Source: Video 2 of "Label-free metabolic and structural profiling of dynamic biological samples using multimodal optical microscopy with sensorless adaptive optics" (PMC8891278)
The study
The authors build a label-free microscope (FOCALS) that records NAD(P)H fluorescence lifetime (FLIM), second harmonic generation (SHG) and optical coherence microscopy (OCM) together, with a deformable mirror for aberration correction.

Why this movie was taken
It is a screen recording of the acquisition software imaging unlabelled NE-4C mouse neuroectodermal cells on a glass-bottom dish at room temperature. Left: controls and counters. Top centre: two-photon autofluorescence intensity (grey), with mean intensity printed. Below it: false-colour lifetime, red about 600 to blue 5000 (ps). Next column: en face OCM (scattering), spectrum, phasor plot (magenta) and raw digitizer trace. Right: depth-resolved OCM and SHG (green). Standard fields are 256 x 256 pixels, 128 x 128 µm; the panel prints 0.4 frames/s, 760 nm, 30 mW. Playback speed is not given. File names mention mirror patterns and moves, but whether the mirror, stage or focus is changed during the recording is not stated.

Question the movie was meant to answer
What do the simultaneous channels display, and how do they update, while the cells are imaged and processed in real time?

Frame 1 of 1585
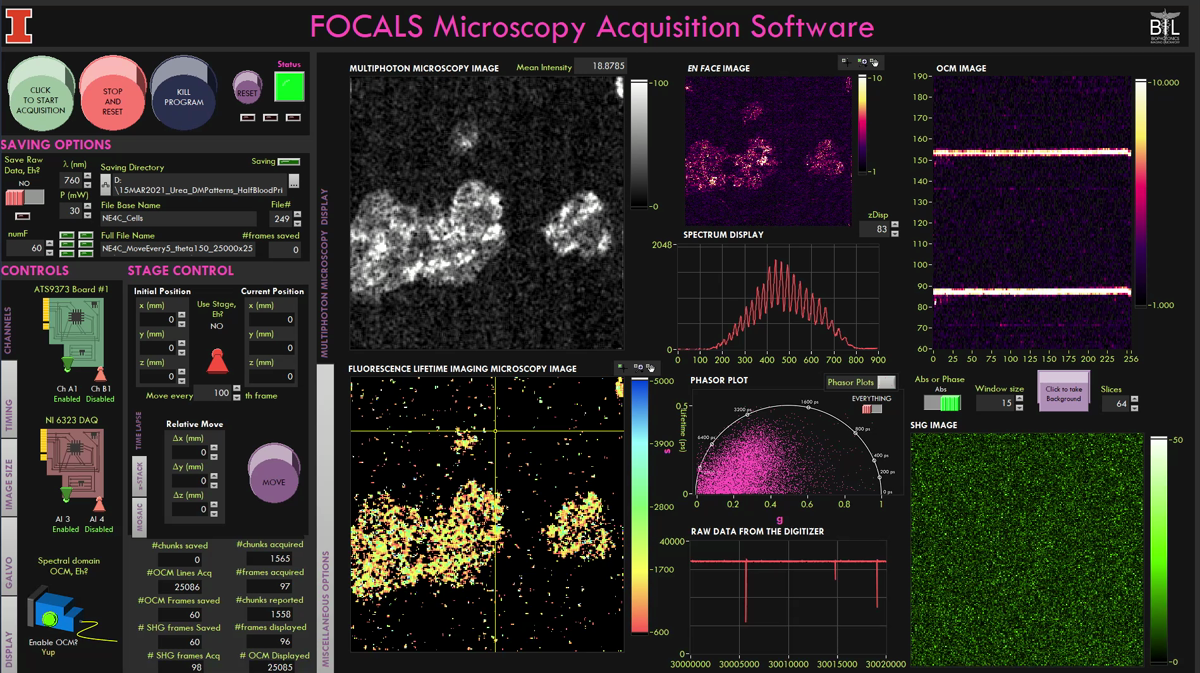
These NE-4C neuroectodermal stem cells are reporting their own metabolism, because 760 nm two-photon excitation makes their NAD(P)H fluoresce without any dye. In other cells, much of this signal comes from mitochondria, where NADH feeds electrons to the respiratory chain, while nuclei stay dim. Free NAD(P)H decays in roughly 0.4 ns and enzyme-bound NAD(P)H in several nanoseconds, so lifetime reflects the balance of the two pools. OCM adds scattering from membranes and organelles, and SHG would reveal ordered, non-centrosymmetric assemblies such as fibrillar collagen.

Here a cluster of touching cells lies beside a separate cell, with a small, dim body above that is probably a cell caught at its edge or a fragment. Their cytoplasm is bright and granular around darker, rounded areas that are probably nuclei; the grains suggest mitochondria but do not resolve them, and photon noise adds to them. The same cells scatter light in the en face OCM. Most cell pixels fall at roughly 1–2.5 ns and the phasor cloud lies largely inside the semicircle, consistent with mixed free and bound NAD(P)H, though few photons broaden it. SHG shows no cell-shaped signal, as expected for cells without a fibrillar matrix. One frame gives a baseline; it cannot show metabolic change or establish viability.

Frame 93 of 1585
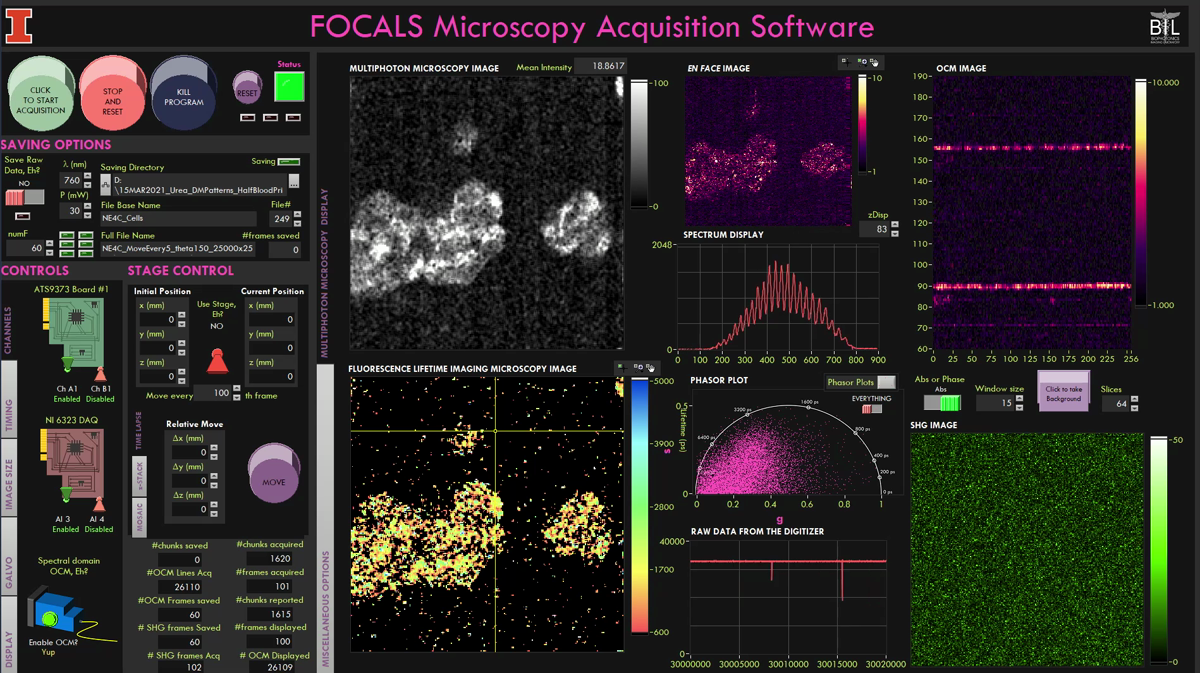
The cells' NAD(P)H pool stays steady over about 10 s (four acquired frames at 0.4 frames/s). Mean autofluorescence barely moves (18.88 to 18.86), most cell pixels keep the same mixed lifetimes, and the phasor cloud holds its place, so nothing points to a shift between free and enzyme-bound NAD(P)H or to obvious bleaching. SHG remains without cell-shaped signal.

What changes is probably which layer of the cells is being sampled. Late in the interval, both bright lines in depth-resolved OCM move together by about three depth pixels and dim. The lower one is probably the glass surface, since cell scatter appeared just beneath it when the scan crossed cells. In the en face OCM, read at an unchanged depth setting, the cells look broader and the lone cell fills in, while its autofluorescence section shows a clearer dim centre, probably nucleus. Cells would not normally spread this abruptly, so a focus or sample shift is likelier than a shape change, though its cause is not shown.

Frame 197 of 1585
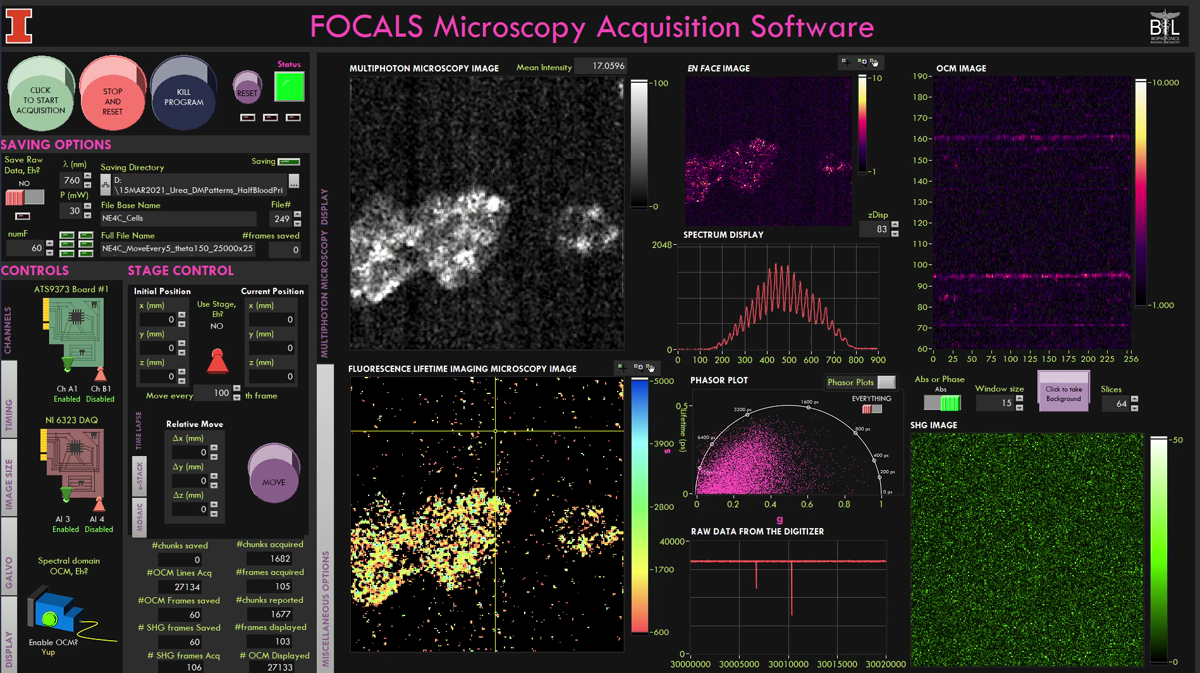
The optical section is probably passing through the cells toward their upper surfaces, so the changing outlines trace their height rather than their behaviour. The small body disappears first, as expected for a low-lying cell edge or fragment near the glass. The lone cell then becomes a clear ring of NAD(P)H-rich cytoplasm around a dark centre, probably its nucleus, before shrinking to a faint, patchy cap. The cluster narrows but stays bright, so its cells probably reach higher.

Over these 10 s or so, the en face OCM profiles also shrink, and the depth-resolved OCM lines move together by about five pixels and dim. That shared shift favours a focus or sample change over rapid cell retraction, although the direction toward the cell tops is inferred. Mean autofluorescence falls from 18.86 to 17.06, probably because less cytoplasm lies in the section: bleaching alone would not shrink outlines so unevenly. The remaining cytoplasm keeps its mixed lifetimes and the phasor cloud stays put, giving no sign of a metabolic shift.

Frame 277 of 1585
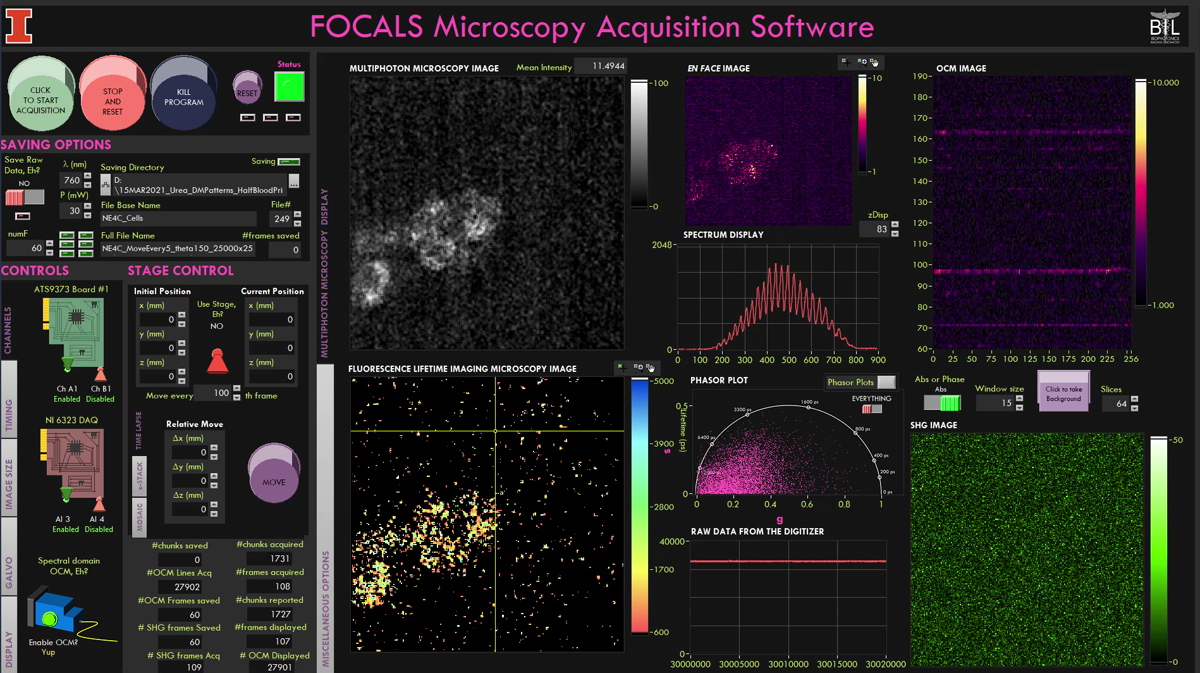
The section has probably left most of the cell volume, and the cluster's continuous mass separates into rounded profiles, as if its cells join lower down but end in separate domes. The lone cell breaks into patches and is lost, so it is probably flatter. In the cluster, a cell at the edge and two or more in the middle become thin rims of NAD(P)H-rich cytoplasm around dim centres, probably nuclei, although vacuoles could look similar.

Mean autofluorescence falls from 17.06 to 11.49 over three acquired frames (about 7.5 s), most steeply in the first half. The paired depth-resolved OCM lines move about two more pixels the same way and the en face profiles also shrink, which again favours a focus or sample shift over retraction or bleaching.

The phasor cloud thins and weights toward the origin, while surviving lifetime pixels look slightly shorter. With so few photons, background can distort both, so neither is good evidence of a change in NAD(P)H binding.

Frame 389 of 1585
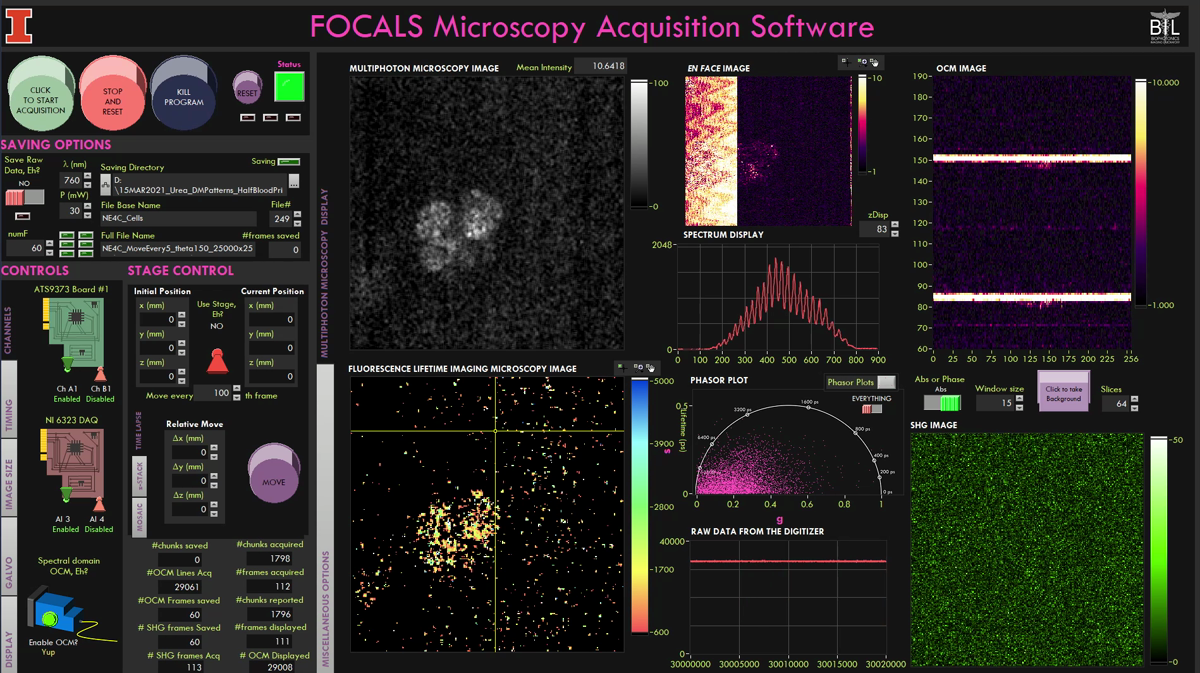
Only the cells' highest caps remain in the section, and its depth is then probably reset toward the glass. The edge cell drops out, leaving three or four rounded profiles that keep NAD(P)H-rich rims around dimmer centres, consistent with the tallest cells of the cluster. Through most of the interval the depth-resolved OCM lines hold near 97.5 and 164, so this loss is probably the delayed autofluorescence view of the climb already made rather than a further one. Mean autofluorescence dips from 11.49 to about 9.2, then recovers to 10.64. The cluster's brightness above its surroundings does not recover; background haze accounts for the rise, so the cells have not gained NAD(P)H signal.

By the end, the paired depth-resolved OCM lines have jumped about 12 pixels back, to about 85 and 152, and brightened strongly, with cell scatter again just beneath them. The lower line now lies near the en face depth of 83, so probable glass reflection swamps the newly scanned strip. This reversal supports the refocusing reading over cell retraction. Autofluorescence has not yet regained the lone cell or the broad cluster, perhaps because that display lags. Surviving lifetimes remain mixed, and the sparse phasor cloud shows no clear metabolic shift.

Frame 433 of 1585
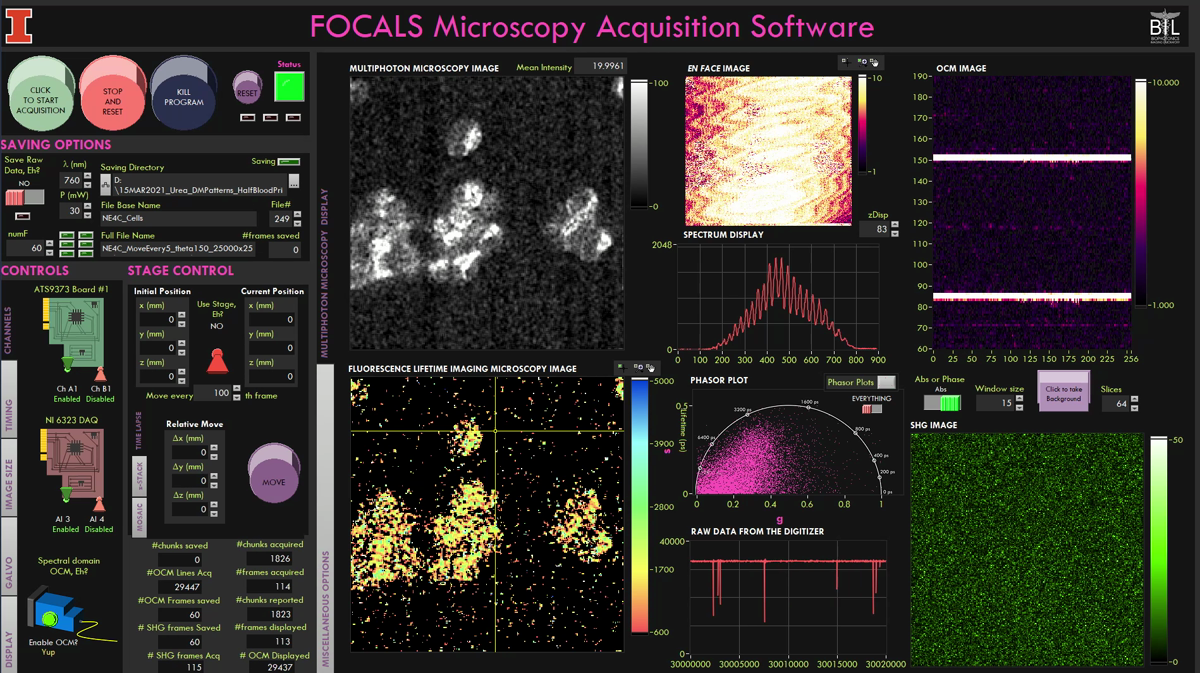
The cells' lower, NAD(P)H-rich cytoplasm has come back into the section, confirming that they had not retracted or lost their fluorescence. The cluster first persists as a hazy profile (mean 12.7), then the lone cell, the broad cluster and the small body reappear together in one display update, with the mean reaching 20.0. The depth-resolved OCM lines had already reset and now hold still, so the delayed autofluorescence was probably display lag.

This section is probably closer to the glass than the first one. The small body is now brighter, as expected for a low-lying structure, and the cluster forms two masses with a dim gap, so my earlier idea that its cells simply merge lower down was too simple. Bright streaks and patches within the cells suggest crowded mitochondria, unresolved here.

With more photons, the phasor cloud refills away from the origin and lifetimes remain mixed, supporting low signal as the cause of its earlier thinning. Probable glass reflection fills the en face OCM, hiding cell scatter.

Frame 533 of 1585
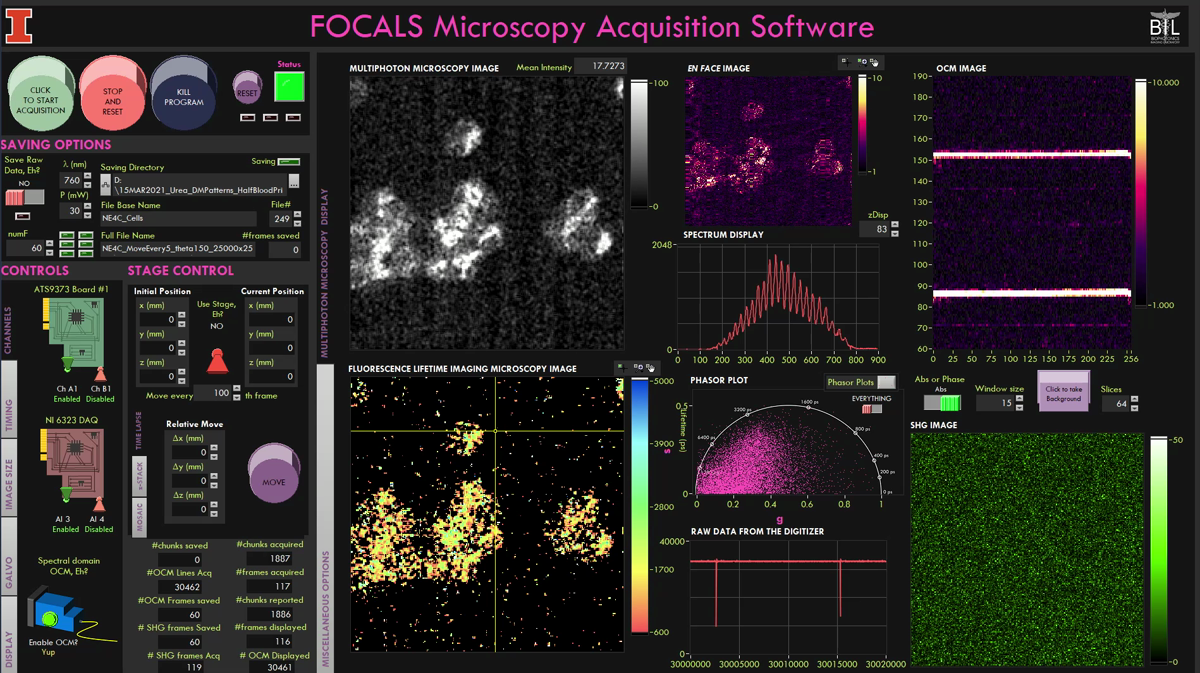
The cells' scattering structure emerges from behind the probable glass reflection as the section apparently starts a new climb from their base. The paired OCM lines move about one and a half pixels, to roughly 87 and 153, in the same direction as the earlier ascent. This takes the reflection away from the en face depth of 83, and its glare falls abruptly to faint fringes, then clears.

Cluster, lone cell and small body then appear as clumped specks and partial rims that broadly match their NAD(P)H profiles. Membranes and organelles, including mitochondria, probably scatter here. The small body scatters from a rim around a dark centre, so it looks more like a rounded cell or vesicle than solid debris.

NAD(P)H-rich cytoplasm now outlines dim centres more clearly, probably nuclei, in the lone cell and cluster. After a brief rise, mean autofluorescence falls to 17.7 over three acquired frames (about 7.5 s), probably through the depth change. Lifetimes and phasor cloud hold, giving no sign of altered NAD(P)H binding.

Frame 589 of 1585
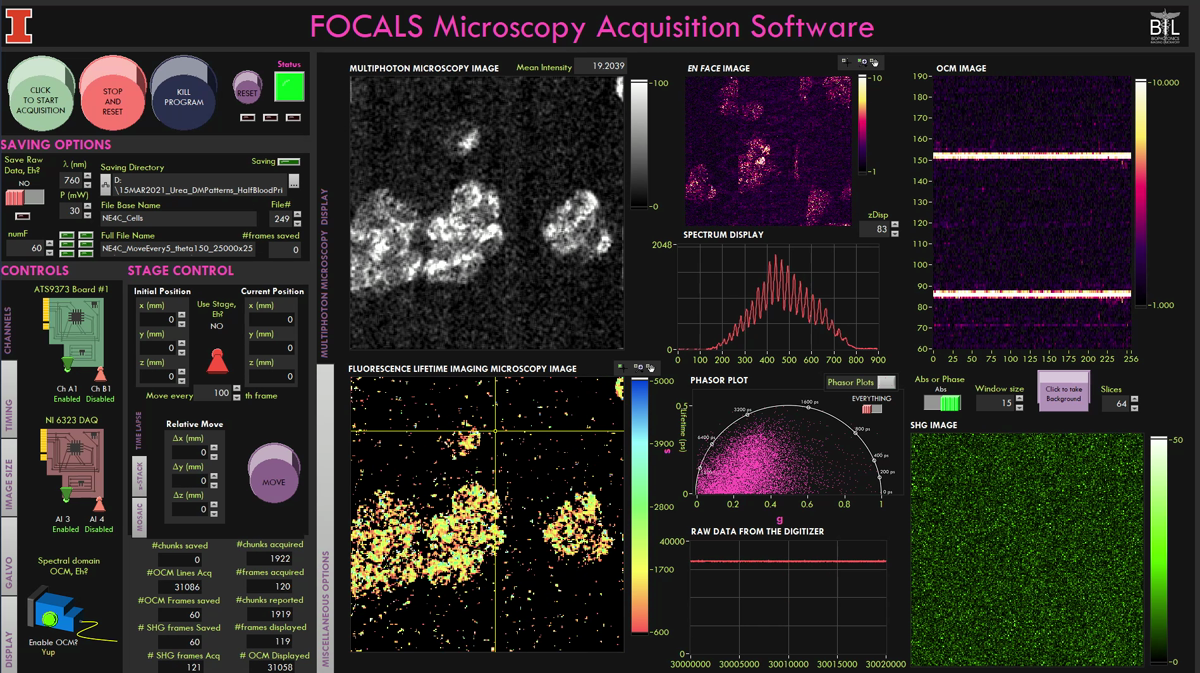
The cells' middle bodies reach the autofluorescence display, revealing that the gap between the two cluster masses lies mostly near their base. Over three acquired frames (about 7.5 s), NAD(P)H-rich cytoplasm bridges most of that gap into a broad band, and the lone cell changes from an incomplete, patchy profile to a fuller, rounder one. The cluster therefore seems to stand on partly separate bases, join at mid-height and end in separate domes. Meanwhile, the small body shrinks and dims, again consistent with a low-lying structure.

Mean autofluorescence rises from 17.7 to 19.2, probably because more cytoplasm is sampled. The depth-resolved OCM lines hold near 87 and 153, so this is probably the delayed view of the climb just made, not a new climb or rapid spreading. Mixed lifetimes and the phasor cloud persist, giving no evidence of altered NAD(P)H binding.

Late in the interval, en face OCM breaks into strips: the lone cell's scatter is cut to a sliver, unfamiliar profiles enter, and the newest strip shows the lone cell at the opposite margin, nearly 100 µm away. No cell crawls that far in seconds, so the sample was probably carried sideways during the scan. Autofluorescence does not show this yet.

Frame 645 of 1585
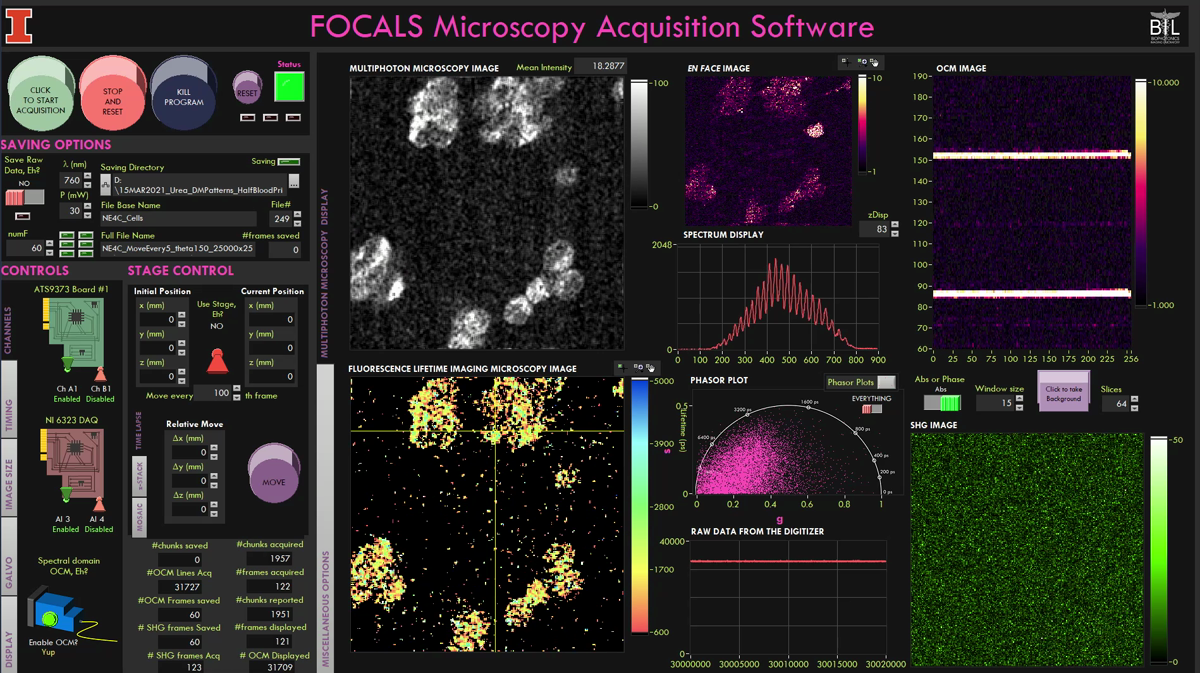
The NE-4C cells have probably been carried sideways in two equal steps, so the sudden new arrangement reflects a lateral sample shift rather than migration. The change strikes partway through one autofluorescence scan: the old cluster persists while the lone cell is cut to a sliver beside new profiles, then the next update replaces the whole field. The lone cell itself remains, now at the opposite margin with the same bright streak and spot, and a cell that had only touched the field's corner comes fully into view. Both have moved about 98 µm across and 22 µm along the field; the composite's new part shows half of that. Untreated NE-4C cells covered only about 66 µm net in 24 h elsewhere (PMC4233645). The depth-resolved OCM lines barely move, so depth stays similar.

En face OCM matches the new NAD(P)H profiles, confirming that it showed this shift first.

Other cells are new to the view: large granular masses and a chain of small, rounded profiles that could be loosely attached or recently divided cells. One small body has dim NAD(P)H but scatters strongly, perhaps a condensed, dying cell or fragment. Mean intensity (18.3) now samples partly different cells, so it cannot show metabolic change; lifetimes remain mixed and the phasor cloud similar.

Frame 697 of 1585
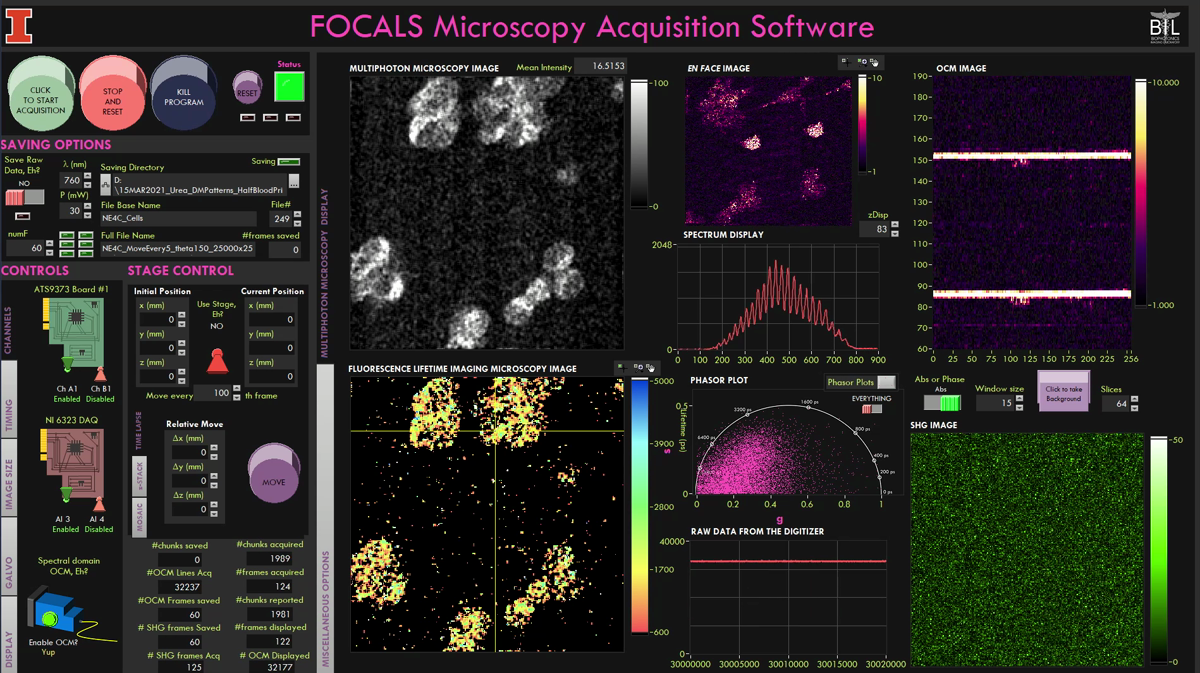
The same NE-4C cells stay in place, with a stable NAD(P)H pattern, while a further lateral sample shift is probably starting. Over two acquired frames (about 5 s), the large granular masses and the chain of rounded cells keep their positions and contacts in autofluorescence, so there is no sign of crawling or detachment.

In the en face OCM, cell profiles change only late in the interval. The strongly scattering small body then appears twice, at its old place and about 50 µm away, and the chain profile is displaced by a similar amount. One body caught before and after a shift explains this better than a second body, division or migration. Autofluorescence again probably lags.

Mean autofluorescence drops in one update from 18.29 to 16.52. A slightly higher section or mild bleaching are possible, although the depth-resolved OCM lines hold near 87 and 152. Lifetimes stay mixed and the phasor cloud overlaps its earlier position, so less signal need not mean altered NAD(P)H binding.

